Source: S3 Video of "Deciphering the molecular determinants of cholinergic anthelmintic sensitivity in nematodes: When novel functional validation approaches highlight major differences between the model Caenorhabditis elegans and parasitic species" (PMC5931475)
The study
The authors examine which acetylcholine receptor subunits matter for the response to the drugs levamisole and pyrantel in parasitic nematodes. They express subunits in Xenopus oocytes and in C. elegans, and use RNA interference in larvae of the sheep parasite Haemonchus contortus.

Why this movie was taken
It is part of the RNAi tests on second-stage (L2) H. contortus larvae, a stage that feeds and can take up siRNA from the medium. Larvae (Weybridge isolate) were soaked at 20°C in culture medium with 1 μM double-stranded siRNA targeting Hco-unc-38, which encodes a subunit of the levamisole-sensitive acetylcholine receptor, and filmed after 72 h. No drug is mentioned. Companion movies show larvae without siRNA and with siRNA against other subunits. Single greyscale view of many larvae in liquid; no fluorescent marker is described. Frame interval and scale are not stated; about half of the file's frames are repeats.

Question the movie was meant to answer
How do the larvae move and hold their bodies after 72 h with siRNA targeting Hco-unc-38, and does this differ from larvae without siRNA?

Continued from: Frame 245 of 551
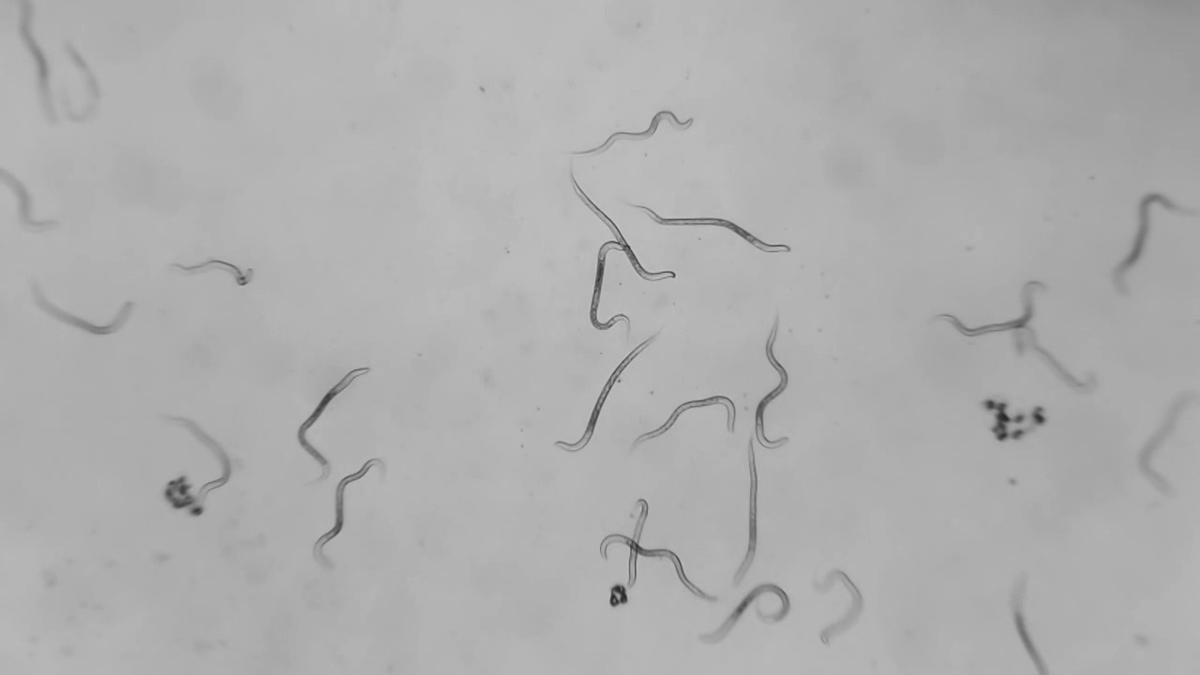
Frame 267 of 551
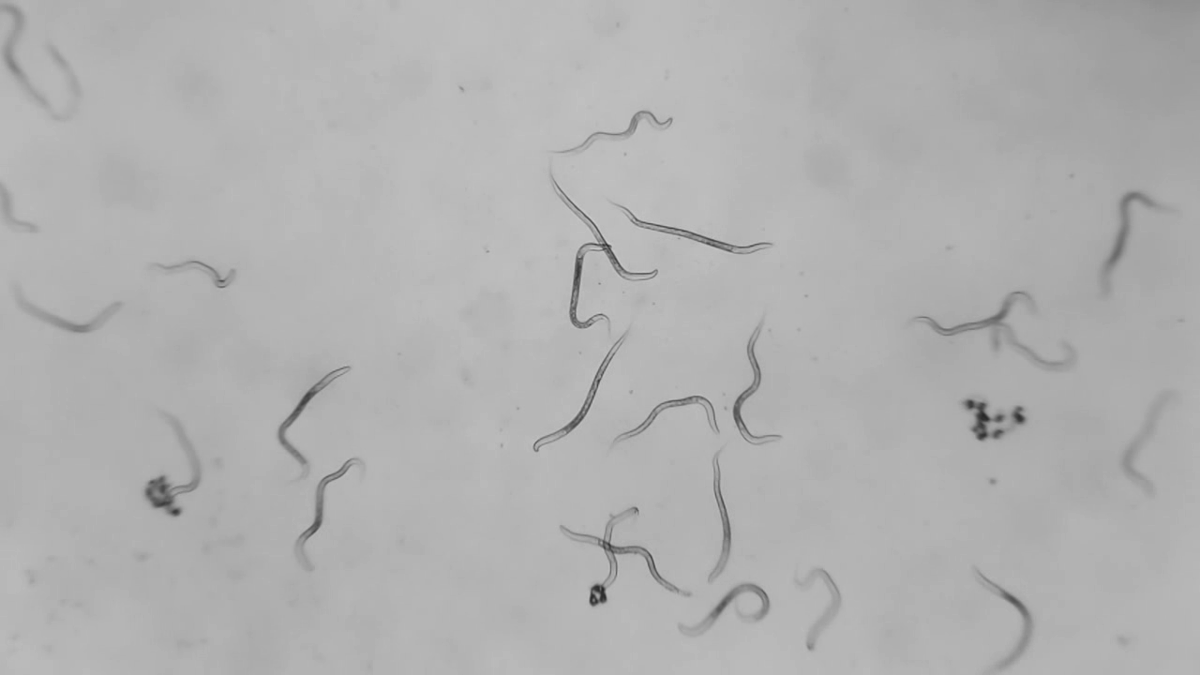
At least one larva repeats rapid bending, which weakens the idea of a general failure to sustain rhythm after *Hco-unc-38* siRNA. The larva at the lower field edge bends into a C, straightens, bends to the same side again, then swings through straight into the opposite C. More of its body is now in view, because its front has gained about another fifth of a body length on the large debris clump, which only drifts. This is slow but real progress, so the bending generates thrust. Its motor circuit and muscle can evidently cycle repeatedly, through residual UNC-38 or other receptors.

The larva above the ringed one also starts bending again: its straight trunk gradually develops opposing bends in its upper and lower halves. What I took as the end of its activity was therefore a pause.

In the pair crossing beside the small debris clump, one hook opens outward and the other reverses, each tip darkening midway as it probably turns in depth. The kinked and multi-bend larvae keep their trunk postures. Activity thus varies strongly between animals, as uneven knockdown or intermittent resting would predict.

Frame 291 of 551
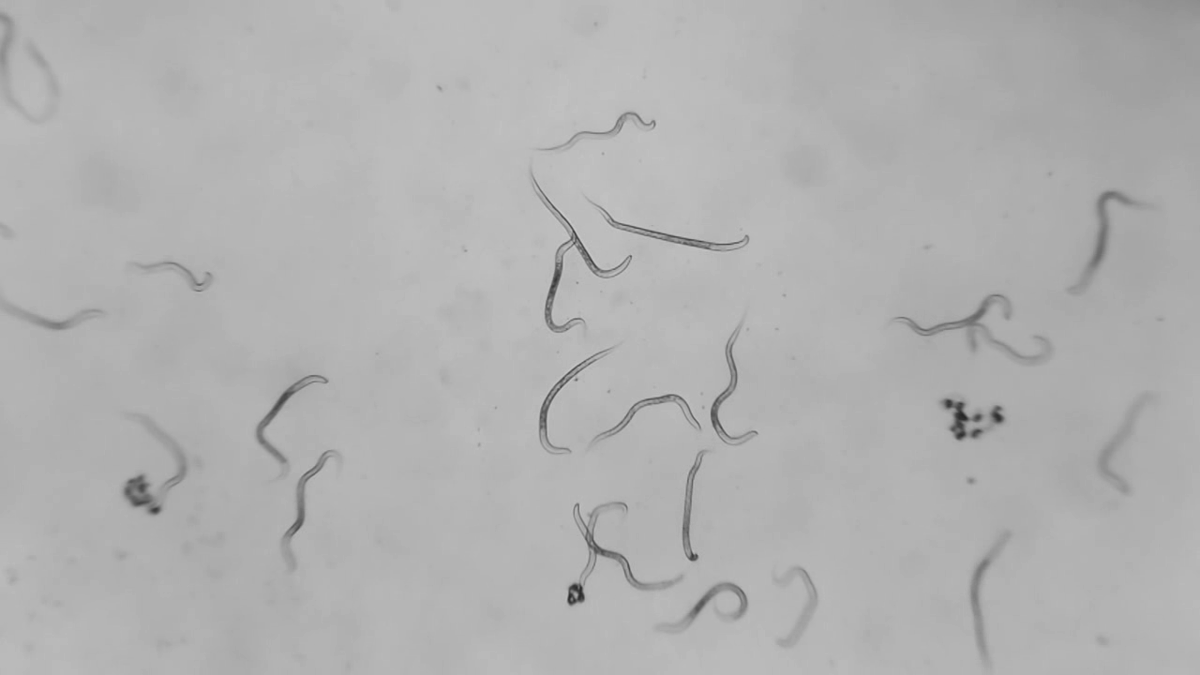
The larva at the lower field edge alternates in a steady rhythm, so a general failure to sustain rhythm after *Hco-unc-38* siRNA now looks unlikely. It swings from one C through straight into the opposite C, back, and over again, with a full cycle taking about 16 frames. Part of its body is still out of view, but its front keeps gaining on the debris, by a little over a tenth of a body length in this interval, so each cycle adds a small net thrust. Its opposing muscle bands evidently receive repeated, alternating drive, through residual UNC-38 or other receptors.

The bowed larva below the crossed pair bends more slowly but recruits its trunk. Its lower tip unhooks and hooks the opposite way, then the bend spreads up the body until most of it forms one arc. This order suggests excitation passing to neighbouring muscle, probably helped by stretch feedback.

The larva above the ringed one instead loses its opposing bends, then shortens as its lower tip darkens, most likely turning in depth. The kinked larva turns its head but keeps its mid-body angle. The difference between animals therefore persists, and uneven knockdown or resting could each explain it.

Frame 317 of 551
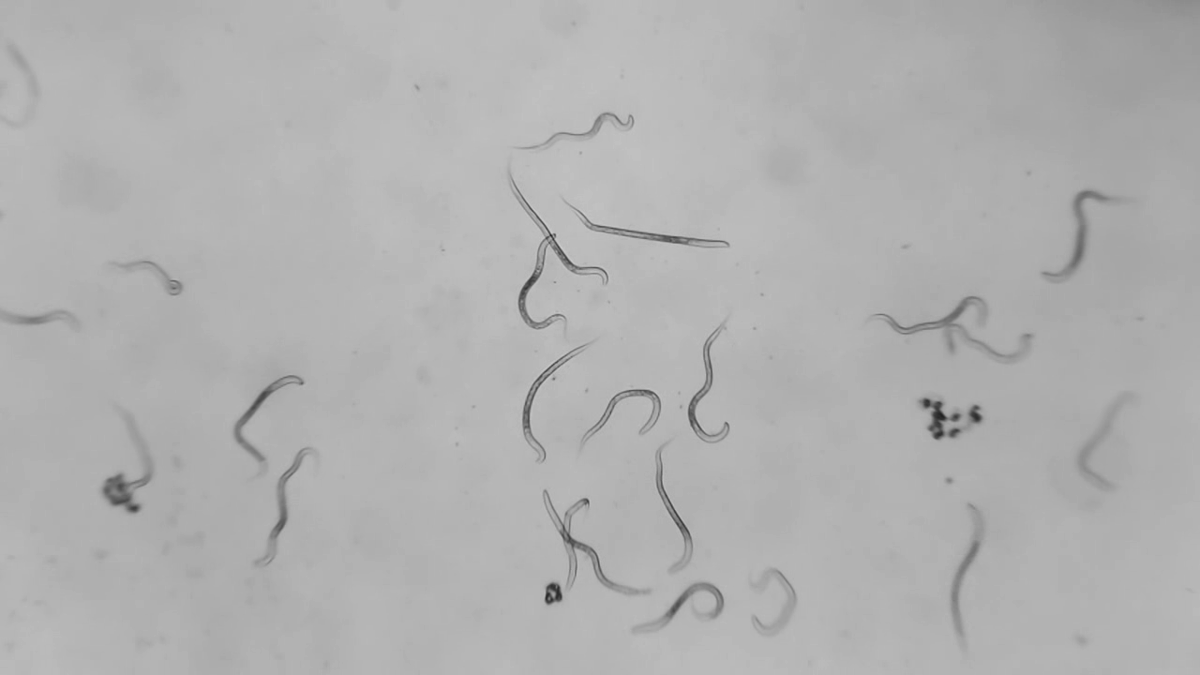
The larva at the lower field edge pauses briefly and resumes, and now that most of its body is visible, its bends look sequential rather than like simple C-flips. It stays nearly straight for about eight frames in open liquid, bends gently to the opposite side, returns sharply to a C, and ends in a shallow S with opposite curves along the trunk. This suggests that, in this animal, propagation as well as rapid alternation persists after *Hco-unc-38* siRNA. Its front gains about another sixth of a body length on the debris, so it is swimming slowly.

Most neighbours contract slowly in one direction. The arched larva curls its end steadily inward, and the S-shaped larva beside it tightens its hook. One of the upper crossed pair takes its end from a hook through straight to the opposite side, while the long straight larva simply releases its hook.

The larva above the ringed one re-extends its dark tip and then forms opposing trunk bends, supporting my reading of its shortening as a turn in depth. Slow, intermittent output remains common, but knockdown and normal resting cannot be separated here.

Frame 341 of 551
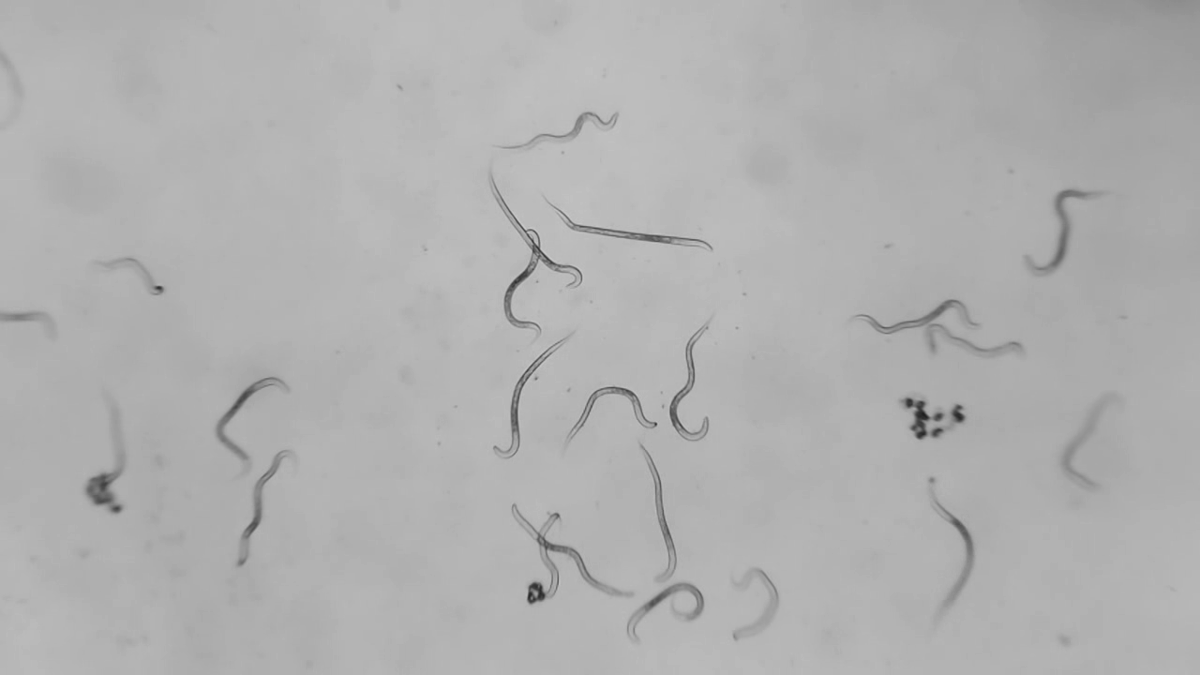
The larva that entered from the lower field edge completes a full bending cycle and begins another, so its rhythm generator and opposing muscle bands still work together after *Hco-unc-38* siRNA. From a shallow S, its upper end bends first, then the whole body bows to that side; the upper end next turns the other way, a deep opposite C follows, and the S returns before it bows again. This end-first order strengthens the case for a wave travelling along the trunk. The wave pushes the animal forward by about another fifth of a body length, until its front tip reaches the small drifting particle.

The neighbours are slower and mostly make a single reversal. The arched larva swings its curled end open and then hooks it outward, so the inward curl was not a fixed contracture. The bowed larva turns its lower tip to the opposite side, while the larva above the ringed one flattens its trunk bends and then hooks its lower end. The kinked larva keeps its angle.

Capacity for alternation and thrust therefore survives, at least in one animal; how often the larvae use it, compared with untreated larvae, remains unknown.

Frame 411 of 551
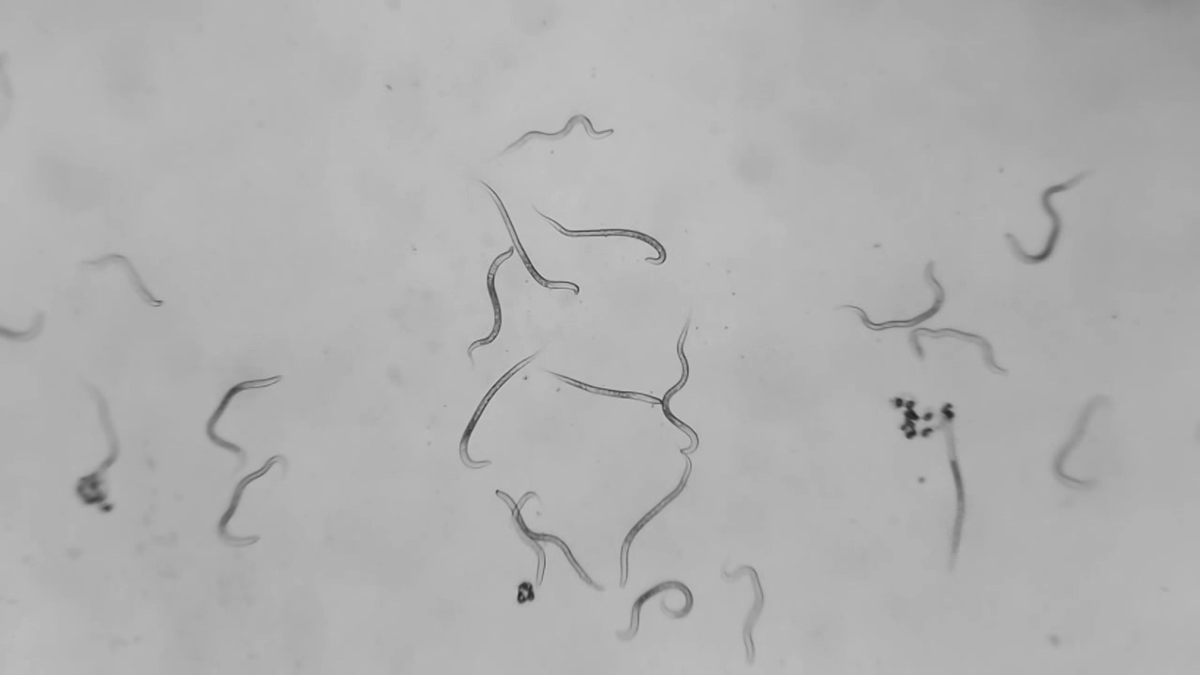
The swimming larva keeps its thrust up after *Hco-unc-38* siRNA. It goes on alternating bows and S-bends, passes the small particle, which only drifts, and reaches the large debris clump, an advance of about 0.4 body length. Each bend starts at the leading, pale end and is followed by the trunk, so alternating excitation is still being passed rearward.

The larva above the ringed one leaves its pause and alternates between a one-sided bow and opposing trunk bends for about two rounds, although it mainly reorients. Residual UNC-38 or other acetylcholine receptors probably supply enough excitation for this.

Others remain slow. The arched larva uncurls its end, then flattens its arch late and fairly quickly until its trunk is almost straight, so that arch was not a fixed contracture. The bowed larva unhooks and re-hooks oppositely while its trunk arcs, and the long straight larva's tip darkens, probably turning in depth, before hooking. The kinked larva holds its angle. Knockdown may alter how often larvae engage locomotion, but the untreated comparison must show that.

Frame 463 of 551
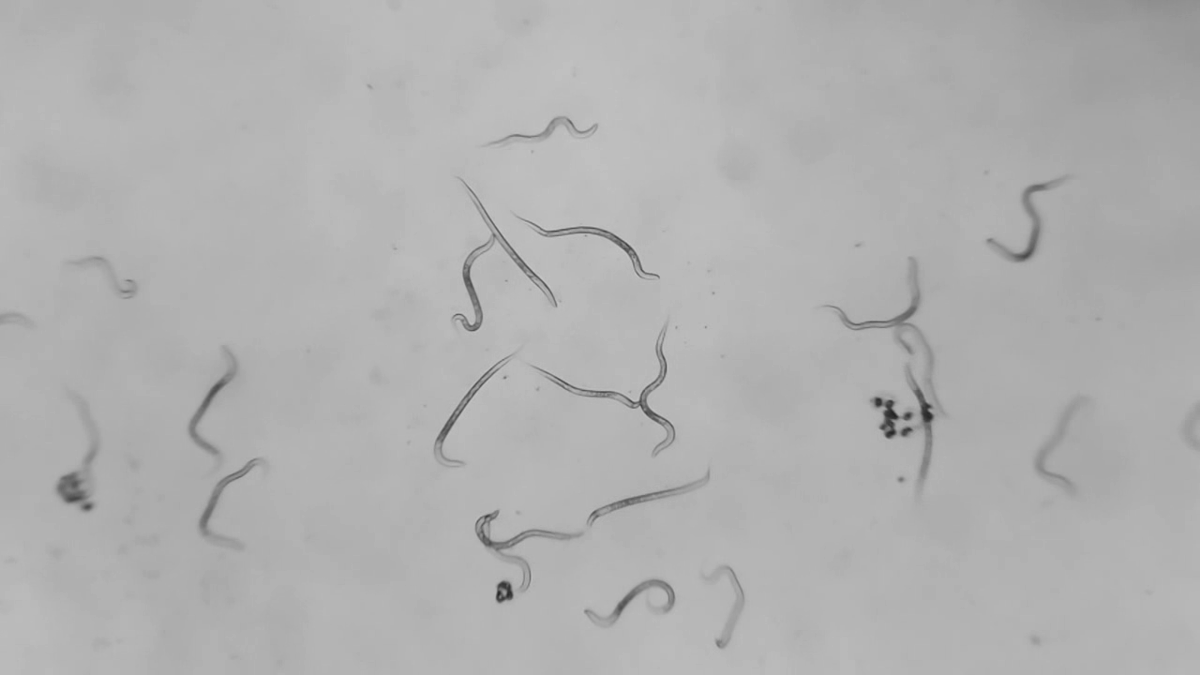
Locomotor drive continues in at least one larva after *Hco-unc-38* siRNA. The swimmer first lies straight against the debris clump for about eight frames, then snaps into deep alternating bends, threads its front past the clump and advances by roughly a third of a body length while the clump only drifts. By the end it is flattening toward straight again. Repeated thrust supports a working wave generator and alternating muscle bands, through residual UNC-38 or other acetylcholine receptors.

The larva above the ringed one passes from a shallow S into a one-sided arc, then straightens. Its upper end comes free of the neighbouring larva and swings outward, so whole-trunk bending turns the body more than it propels it.

Elsewhere, ends act slowly. In the upper crossed pair, one tip stays dark for much of the interval, then re-extends, suggesting a bend in depth; its partner winds its lower end into a hook. The larva beside them reverses its hook through a similar dark-tipped phase. The kinked larva reverses its head bend but keeps its mid-body angle. Activity remains uneven, so knockdown may affect locomotor engagement, but individual variation or resting remains possible.

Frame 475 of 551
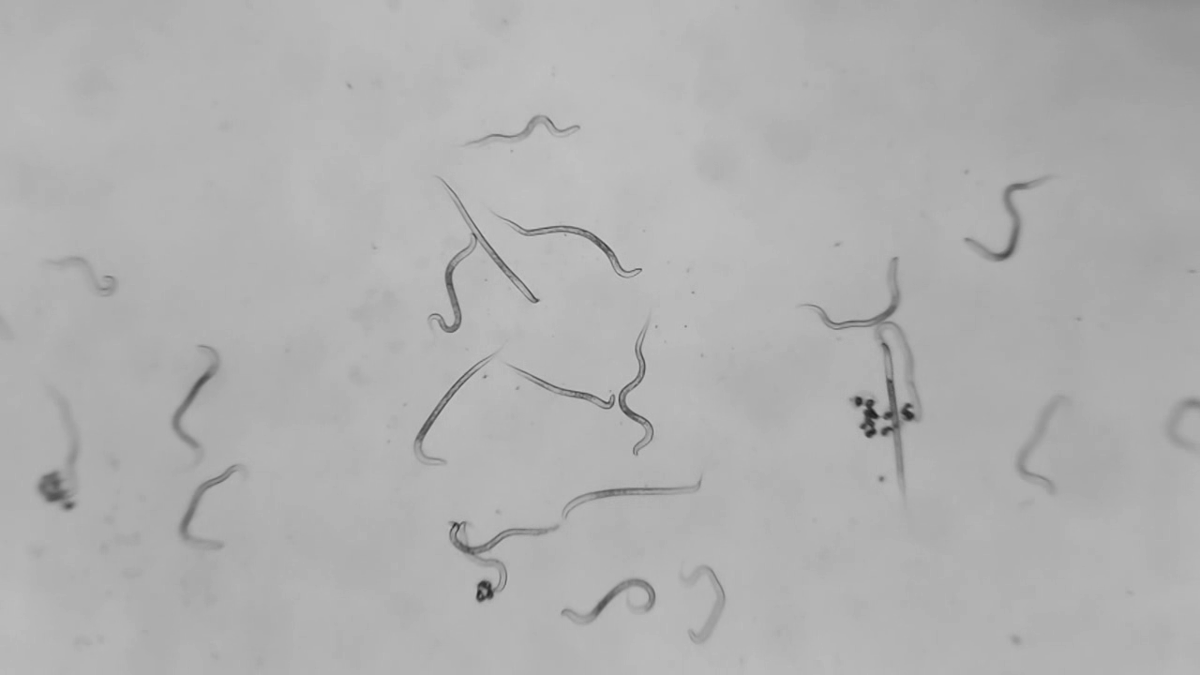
The swimmer stops bending its trunk again, as it did in two earlier brief straight phases. Early in the interval its curved body straightens beside the large debris clump, then it stays nearly straight, and its rear end gains almost no ground against the clump. Its front tip meanwhile darkens and foreshortens before extending again, so the head probably still bends in depth while the trunk rests. Its wave generator therefore starts and stops, and straightness in a capable larva need not mean muscle failure. This is probably an ordinary pause, since an earlier one came in open liquid, though obstruction by the debris or weakened excitation after *Hco-unc-38* siRNA could contribute.

Others make slow, small posture changes. The multi-bend larva opens its lower hook until the tip points along its body while its trunk curves persist; its neighbour winds its tip into a tighter hook and loses contact with it. The larva that began above the ringed one, now lying above the small clump, smooths a sharp bend near one end into a broad trunk arch, keeping its opposite tip hooked. A crossed larva's tip darkens, probably turning in depth. Output remains intermittent, and only untreated larvae can show whether these pauses are abnormal.

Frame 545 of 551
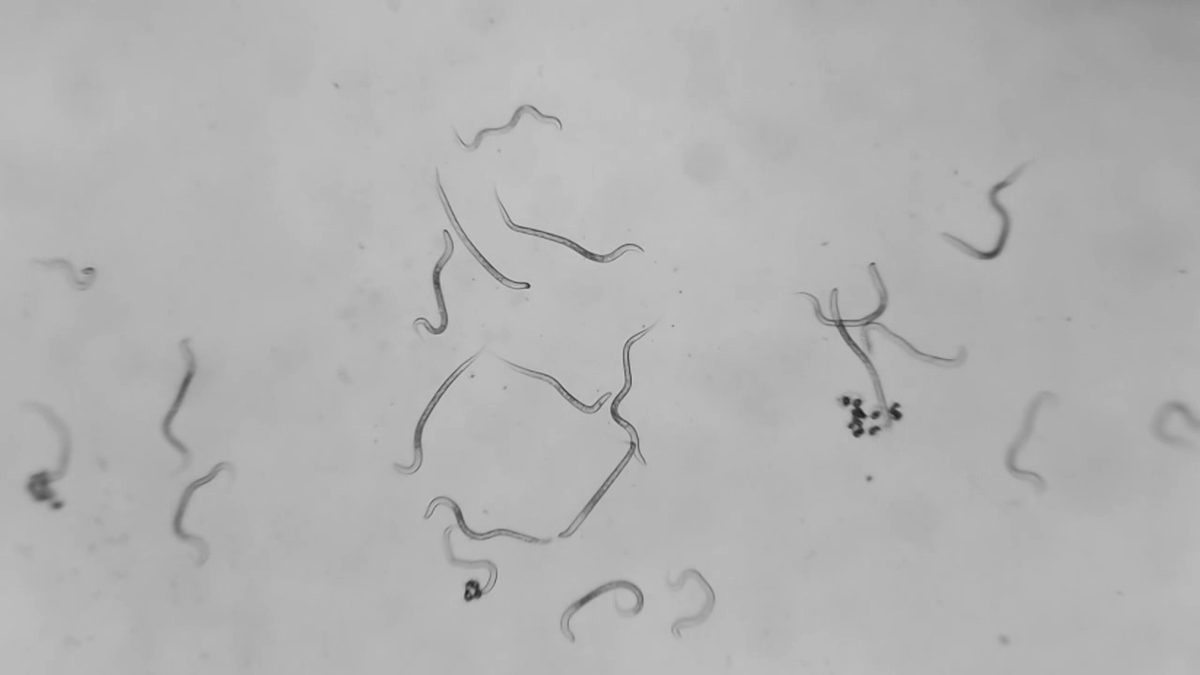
The swimmer's pause was brief: it restarts its locomotor drive, which argues against muscle failure or entrapment after *Hco-unc-38* siRNA. It snaps from straight into a deep C beside the large debris clump, passes through an S into the opposite curve, and makes about two and a half such cycles. These deep bends carry it forward by roughly a third of a body length, until its front overlaps the neighbouring larva and only its rear remains at the clump. It then lies nearly straight again for about 14 frames with little advance, before its front resumes bending. Drive therefore comes in bouts.

The larva that began above the ringed one bows its lower trunk, then straightens as its body swings steadily round until its upper end meets the multi-bend larva. Its tip darkens twice, probably turning in depth. This bending mainly reorients it. The larva lying alongside the swimmer straightens and swings outward, by its own muscle or because the swimmer pushes it. Beside the small clump, a dark, folded end re-extends into an open arch, while the bowed larva reverses its lower hook slowly. The kinked larva again keeps its mid-body angle.

The machinery for waves and thrust is therefore present, probably through residual UNC-38 or other acetylcholine receptors, but most larvae use it little. Uneven knockdown or ordinary resting could explain that; only the untreated larvae can decide.

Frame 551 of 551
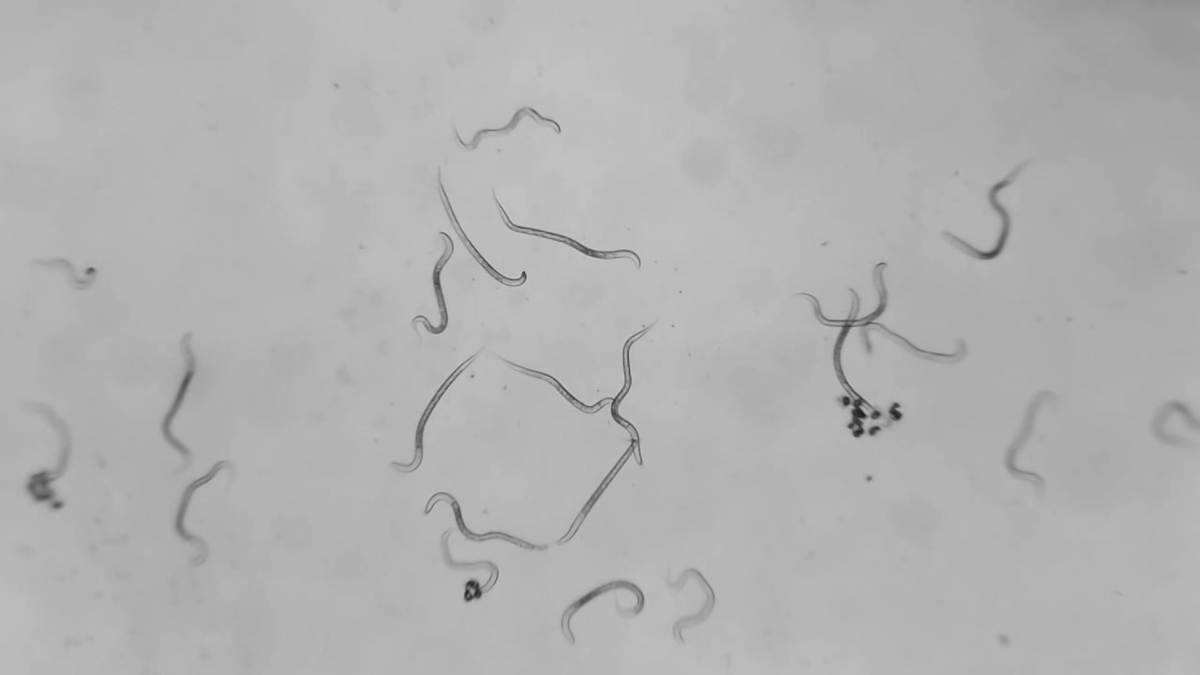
The swimmer sends another bend from front to rear, so its travelling wave has resumed after *Hco-unc-38* siRNA. Its front turns sharply toward the overlapping larva, the trunk bows behind it, and the bow deepens and shifts back toward the large debris clump while the front swings the other way to start the next bend. This order fits head-initiated drive with stretch feedback, as in *C. elegans* (PMC8560089). The animal gains little ground over this half-cycle.

Others move only their ends. The larva beside the multi-bend one unhooks and touches it again, two upper larvae hook their tips, and the larva that began above the ringed one stays straight.

By the end, the larvae are neither paralysed nor locked in one posture. Wave propagation and thrust are possible, probably through residual UNC-38 or other acetylcholine receptors, yet most animals bend slowly and locally. Whether knockdown reduces locomotion, or these are resting or unevenly affected larvae, requires the no-siRNA movie and a measure of knockdown.

